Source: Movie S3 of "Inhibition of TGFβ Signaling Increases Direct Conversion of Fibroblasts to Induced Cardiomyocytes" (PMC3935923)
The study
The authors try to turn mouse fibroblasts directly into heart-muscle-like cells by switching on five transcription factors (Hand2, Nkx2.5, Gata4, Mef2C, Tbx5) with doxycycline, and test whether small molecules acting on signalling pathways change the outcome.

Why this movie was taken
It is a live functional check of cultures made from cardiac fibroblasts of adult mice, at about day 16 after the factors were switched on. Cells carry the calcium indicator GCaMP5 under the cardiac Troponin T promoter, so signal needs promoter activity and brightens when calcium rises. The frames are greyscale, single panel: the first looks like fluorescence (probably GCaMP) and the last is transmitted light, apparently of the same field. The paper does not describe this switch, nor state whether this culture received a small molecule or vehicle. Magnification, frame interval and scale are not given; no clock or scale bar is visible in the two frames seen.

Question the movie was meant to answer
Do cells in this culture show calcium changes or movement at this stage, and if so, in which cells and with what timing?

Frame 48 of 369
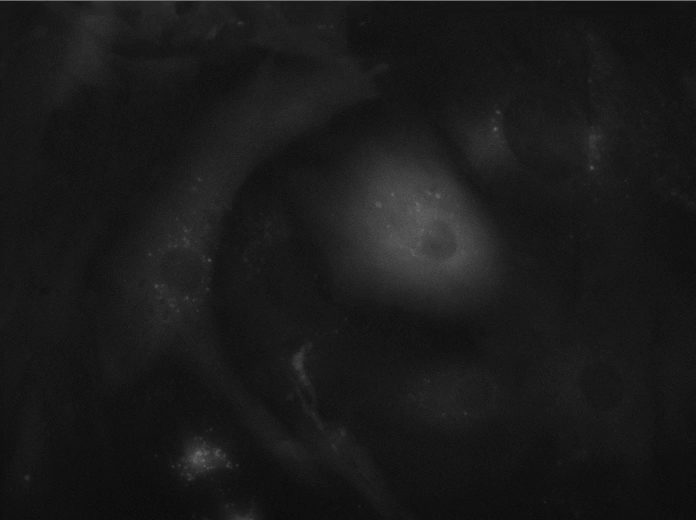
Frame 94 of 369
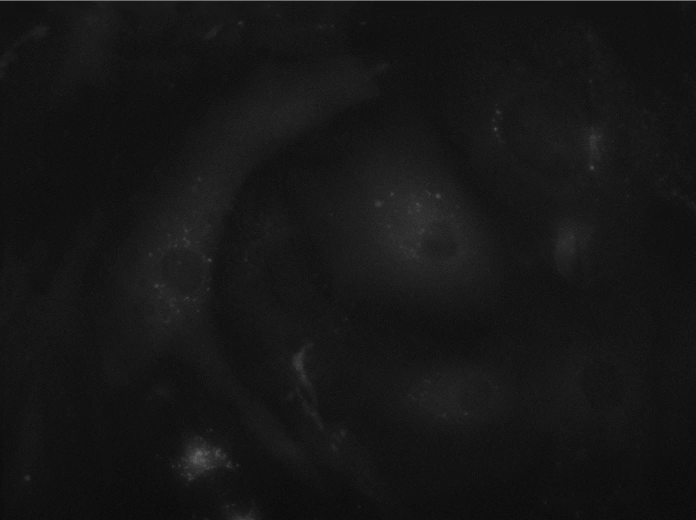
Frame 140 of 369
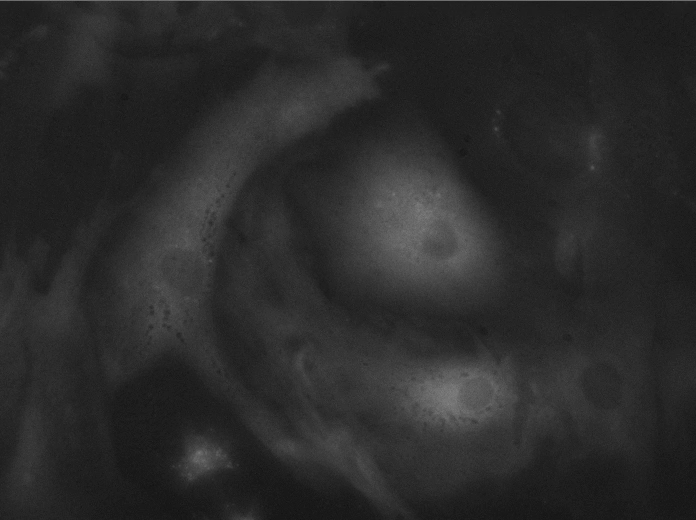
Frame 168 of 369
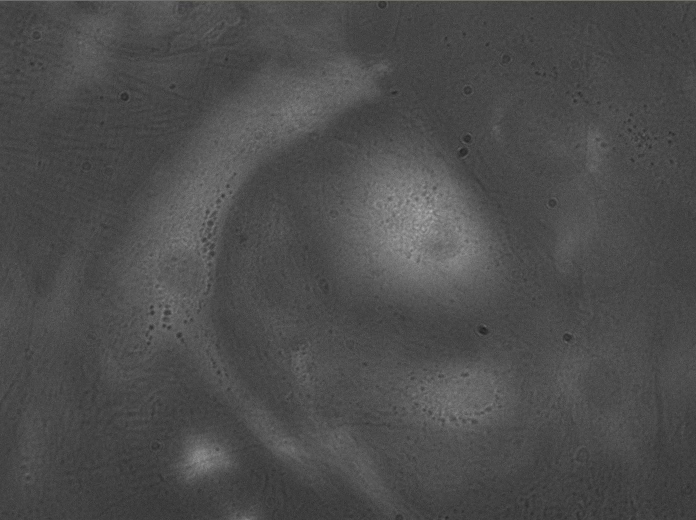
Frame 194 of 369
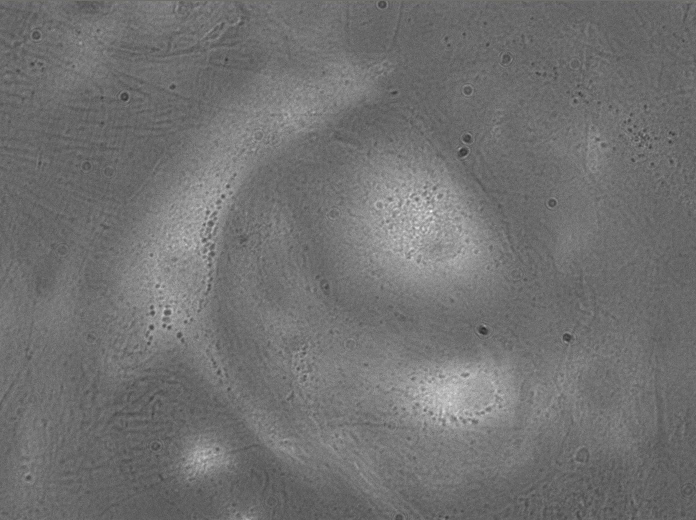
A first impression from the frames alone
The flat cell drops a beat after its lag has grown, like Wenckebach conduction. Seen, from the peaks logged in the notes: the curved cell peaks at 120, 127, 135, 145, 153 and 161. The flat cell peaks at 122, 130, 140, none, 156 and 163. The lag goes 2, 3, 5, dropped beat, then 3 and 2. The sheets agree: at 137 the curved cell is bright and the flat cell moderate, at 140 the flat cell is bright, and at 147 the curved cell is bright while the flat cell is dim. Known: a growing delay followed by a dropped beat and a reset lag is the signature of a driven cell with incomplete recovery, as in the AV node and in weakly coupled heart-cell pairs. Inference: fibroblast-derived cells may form a unidirectional, rate-dependent junction. The notes report only dropped beats and later locking. There is only one such sequence, and sampling of two to three frames makes each lag uncertain.

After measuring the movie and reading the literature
Neighbour heart-like cell skips beats without growing delay
In one pair of cells in a mouse fibroblast culture turned towards heart muscle, one cell's calcium beats follow its neighbour's and are skipped 5 times in 23, but the claimed steadily growing delay before a skip is not supported.

This concerns one pair of cells in one movie. A curved cell and a flat cell beat in calcium, and their beats are related: in the long burst all 11 flat upstrokes come close after a curved upstroke (shifted null mean 4.8, p = 0.009). The reverse fails in 5 of 23 curved beats.

The tests that failed come first. Wenckebach conduction predicts that the delay grows before a beat is lost. Of four drops with a measurable preceding delay, three followed short ones (0.6, -0.3, 0.2 file frames); the longest, 3.0, was followed by a conducted beat. In the sequence the reader chose, curved tail to neighbouring flat cell gives 2.4, 2.5, 2.6; lower curved end to flat cell gives 1.7, 2.5, 1.5; only mid-curved to flat nucleus lengthens, to 3.65. The file holds 149 distinct images in 369 frames, and a fixed delay sampled in this way imitates such growth in 19-31% of runs. The shortening after the drop appears in all three measures, but the smallest of them could also be chance (2-20% of runs).

The dropped beat itself is real. While the curved cell fires at 142-145 the flat cell keeps decaying, and nothing rises in its difference maps.

Across the movie a simpler pattern remains. After a pause or an unanswered beat, six delays run from -0.3 to 1.1; the other twelve run from 0.0 to 3.0, ten of them 1.2 or more (p = 0.003; a second pair of regions gives p = 0.008). None of 400 fixed-delay simulations at each of three delays gave so strong a relation. Two unrested beats with almost no delay go against it, the graded relation at short recoveries is weak, and recovery time does not predict which beats fail (p = 0.20).

The likeliest reading is a weakly coupled follower with incomplete recovery, well described in native heart-cell pairs (PMC12740972). That cause is inferred. Calcium cannot separate failed conduction from failed calcium release, and a shared driver is not excluded. Strict one-way driving is undecided: in one of three burst onsets the flat cell's early rise is proportionally larger than the curved cell's.

The source paper reports beating and counts active cells; its text and the figures opened show no traces, delays or connexin. The other three movies have no suitable pair.

Verdict: skipped beats confirmed, Wenckebach growth not. Faster voltage imaging with pacing would decide.

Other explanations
1. True Wenckebach: about 8%. For: mid-curved to nucleus lag 2.45, 2.5, 3.65, then reset. Against: two other measures do not lengthen; 3 of 4 drops follow lags of 0.6 or less; the longest lag (3.0 at 197.5) preceded a conducted beat; a fixed lag imitates the growth in 19-31% of runs.

2. Calcium-release failure in the flat cell with the action potential conducted each time: about 22%. Predicts the same calcium record. The flat cell's broader transient (single-beat fit td 6.8-8.2 against 3.5-4.4) is compatible. Needs voltage.

3. Shared driver or two loosely synchronised oscillators on a burst plateau: about 15%. For: common silences and the thick cell's sustained signal. The first burst beat may not start in the curved cell: in 58-61 the flat west edge shows 15% of its next step (3.0 of 17.7) against 2.5% for mid-curved (1.1 of 44) but 7% for curved top (2.7 of 38.5). In 253-255 it is about 16-20% against 16% for curved top; 102-104 is near noise. So 1 of 3 onsets leans to the flat cell and the others are undecided. Against: no unpaired flat beat.

4. Sampling alias: explains the 2, 3, 5 growth, possibly this one reset; not the skipped beats nor the rested/unrested difference.

5. Transmitted-light bleed: rejected; three drops (3.5, 19, 34) precede the light.

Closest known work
Nearest: PMC12740972, review of ventricular cell pairs (opened by keyword). Same: partial uncoupling takes a pair from no delay to measurable delay to block; faster pacing lengthens delay; coupled pairs show 2:1, 4:3 and 4:1 patterns and sub-threshold followers. Differs: native myocytes or models, voltage, controlled pacing. Left as new: only that one spontaneous pair of adult-fibroblast-derived iCMs shows the same kind of pattern in calcium.

PMC10891142 (opened by keyword): simulated myocyte pairs joined by fibroblasts, with delay and intermittent response; model only.

PMC4579788 (opened by keyword): iCMs with Cx43 between TnT+ cells and calcium transients; no pairwise lag in the passages read.

PMC4585316 and PMC12259345: not opened, seen in checks. Searches cover titles and abstracts only.

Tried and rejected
Peak timing as a lag measure: whole image steps only, and biased by the flat cell's slower transient; half-rise used instead. Pixel bootstrap: gives narrow intervals but omits sampling-phase error, so not used as proof. Single recovery threshold for drops: rejected. Graded recovery-lag curve at short recoveries: weak, and absent in the second region pair. One-way driving at burst onset: undecided. Missed flat transient near 145: rejected. Replay: none found. Other movies: no suitable pair. Motion in the transmitted-light part: not measured.

